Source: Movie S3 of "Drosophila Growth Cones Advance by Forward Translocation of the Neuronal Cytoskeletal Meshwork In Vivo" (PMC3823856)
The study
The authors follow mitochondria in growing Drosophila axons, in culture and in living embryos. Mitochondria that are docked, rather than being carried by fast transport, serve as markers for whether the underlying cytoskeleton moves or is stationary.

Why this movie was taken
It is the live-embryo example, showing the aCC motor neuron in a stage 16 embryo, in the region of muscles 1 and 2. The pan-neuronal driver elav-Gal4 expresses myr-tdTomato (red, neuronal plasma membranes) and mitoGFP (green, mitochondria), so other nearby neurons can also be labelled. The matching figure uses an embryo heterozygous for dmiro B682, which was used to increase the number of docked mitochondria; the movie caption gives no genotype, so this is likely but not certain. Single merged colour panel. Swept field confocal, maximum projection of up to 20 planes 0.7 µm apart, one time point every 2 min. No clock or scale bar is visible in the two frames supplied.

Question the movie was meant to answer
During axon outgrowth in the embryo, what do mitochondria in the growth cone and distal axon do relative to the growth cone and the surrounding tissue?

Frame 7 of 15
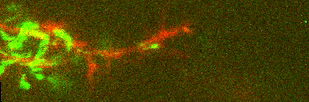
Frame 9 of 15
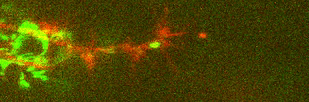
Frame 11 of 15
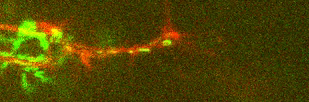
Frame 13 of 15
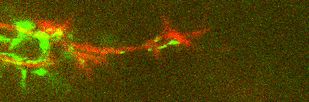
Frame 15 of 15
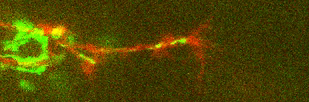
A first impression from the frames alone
The leading mitochondrion passes a sideways process whose root stays nearly fixed. A process roughly perpendicular to the axon recurs at almost the same tissue position from about frame 8 to frame 14. The leading mitochondrion lies behind its root in frames 7-9, level with it in frames 10-12, and ahead of it in frames 13-15. This gives a reference within the neuron: the interior moves forward while part of the cell surface stays in place. I infer that the process may mark an adhesion site past which the cytoskeleton slides, and that the pause level with it may be more than coincidence. The result limits any claim that the whole growth cone, membrane included, moves as one block. Successive new filopodia at a favoured site are an alternative.

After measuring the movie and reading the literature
Growth cone interior overtakes a lagging side filopodium
In one live fly embryo, the leading mitochondrion of a growing motor axon moved forward past the base of a sideways, finger-like process that lagged behind and then withdrew, an ordinary way for a filopodium to end up behind an advancing growth cone.

A growing axon could advance as one block, or its interior could move past parts of its surface that lag behind. The first reader saw a sideways process on this aCC growth cone that the leading mitochondrion overtakes. This rests on one event in one embryo. No adhesion, muscle, microtubule or depth information is available, so any anchor is untested.

The event is real. The process stands far above background in frames 8-13, is faint in 6-7 and 14, and is gone in 15. The proximal tissue drifts by no more than 1 px in frames 4-15. Over frames 8-14 the mitochondrion advances 4.3±0.6 px per frame and the root 1.0±0.4; the gap grows by 3.3 px per frame (bootstrap 2.5-4.1), from about 6 px behind to 12 px ahead. Allowing for the tilt of the axon, the crossing comes near frame 12, with the same order.

Several measurements go against the stronger reading. The root is not fixed throughout: it creeps forward about 2 px per frame in frames 6-11 and stalls only in 10-14. The pause level with the process is unremarkable, since the mitochondrion also stalls in frames 7-9 and 14-15. Another, weak process below the growth cone moved forward with it in frames 8-11. And the dense red body of the growth cone advances at 2.3 px per frame, so the membrane as a whole is not stationary.

The simplest account is a lateral filopodium whose base lags, then stalls, while the core moves on; it leans backward, shortens and vanishes. A static stack of the same axon type shows side filopodia on the shaft behind the growth cone. Successive filopodia at one site cannot be excluded, and motor transport of the mitochondrion would remove the mechanical meaning.

The source paper shows this neuron in Figure 3, where the process and the mitochondrion's approach can be seen, but neither marks nor measures it. Its panel times conflict with the stated 2 min interval, so speeds are uncertain twofold.

Different motion of core and filopodia is known from cultured chick and Aplysia neurons, and filopodia that fall back and disappear are described in migrating cells. Neither other movie could test a repeat. What is left as new is one measured in vivo example of a known kind.

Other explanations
1. Successive new filopodia at a favoured site rather than one persistent process. For: shape and length change and the root jumps 3-6 px between frames. Against: present in every frame 8-13 within about 7 px, then progressively shorter in 12-14. About 35%; it is a variant of the best explanation, not exclusive of it.
2. Another neurite at a different depth, crossing in projection. For: pan-neuronal driver, maximum projection; not testable here. Against: it drifts with the growth cone in frames 6-11 and is gone by 15; the Figure 3 legend says this region is free of other axons. About 8%.
3. Drift or misregistration. Against: residual at most 1 px in frames 4-15 and both markers are in the same frames. Under 3%.
4. The mitochondrion travels by motors through a stationary core, so the passing says nothing about the cytoskeleton. For: steps are uneven, from -3 to 14 px. Against: the dense red body also advances (2.3 px/frame) and the mean speed is in the paper's docked range. About 25%; compatible with the observation, but would remove the mechanical reading.
5. An adhesion site that also holds back the mitochondrion. Against: equal stalls elsewhere. About 5%.

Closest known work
Nearest opened: PMC5544698 (passages): chick and Aplysia neurons in culture; axonal microtubules and docked mitochondria move forward (13-18 µm/h in one set) while P-domain filopodia and veils move rearward (about -150 µm/h). Same: core and peripheral protrusions move differently. Different: culture, and rearward flow rather than a slow or stalled process. What is left as new: one in vivo example with the order of passing measured.
PMC2910478 (passages): in migrating cells lateral filopodia move toward the cell body and disappear while the cell advances; filopodia may be anchored by focal complexes. Same behaviour, different cells, no mitochondria.
PMC3823856 (source, read in large part): same movie; forward mitochondrion reported, process not.
PMC6751374 (passages): zebrafish growth cones in vivo, mitochondrial positioning follows growth-cone behaviour; no fixed filopodium as reference in the passages seen.
PMC11888602 (passages): C. elegans axon adhesion and dynamic side filopodia in vivo; no organelle passing.
PMC10376711, PMC11524947 (passages): point contacts and bulk flow; background.
Older culture work on microspikes left behind growth cones is recalled only, not opened.

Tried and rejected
Drift (rejected). Noise (background 99th percentile z=3.5). Pause specific to the process (rejected). Lagging as a rule for all side processes: tracked six others; one weak one moved forward with the growth cone, and most tracks were too poor to count. Repeat in Movie S1: kymographs gave no clear passing event; Movie S2 static. Correction: gap slope 3.6 used hand-chosen positions; replaced by 3.3. All ten searches were used; none returned a report of a mitochondrion passing a fixed filopodium root in vivo, but the index covers open titles and abstracts only.

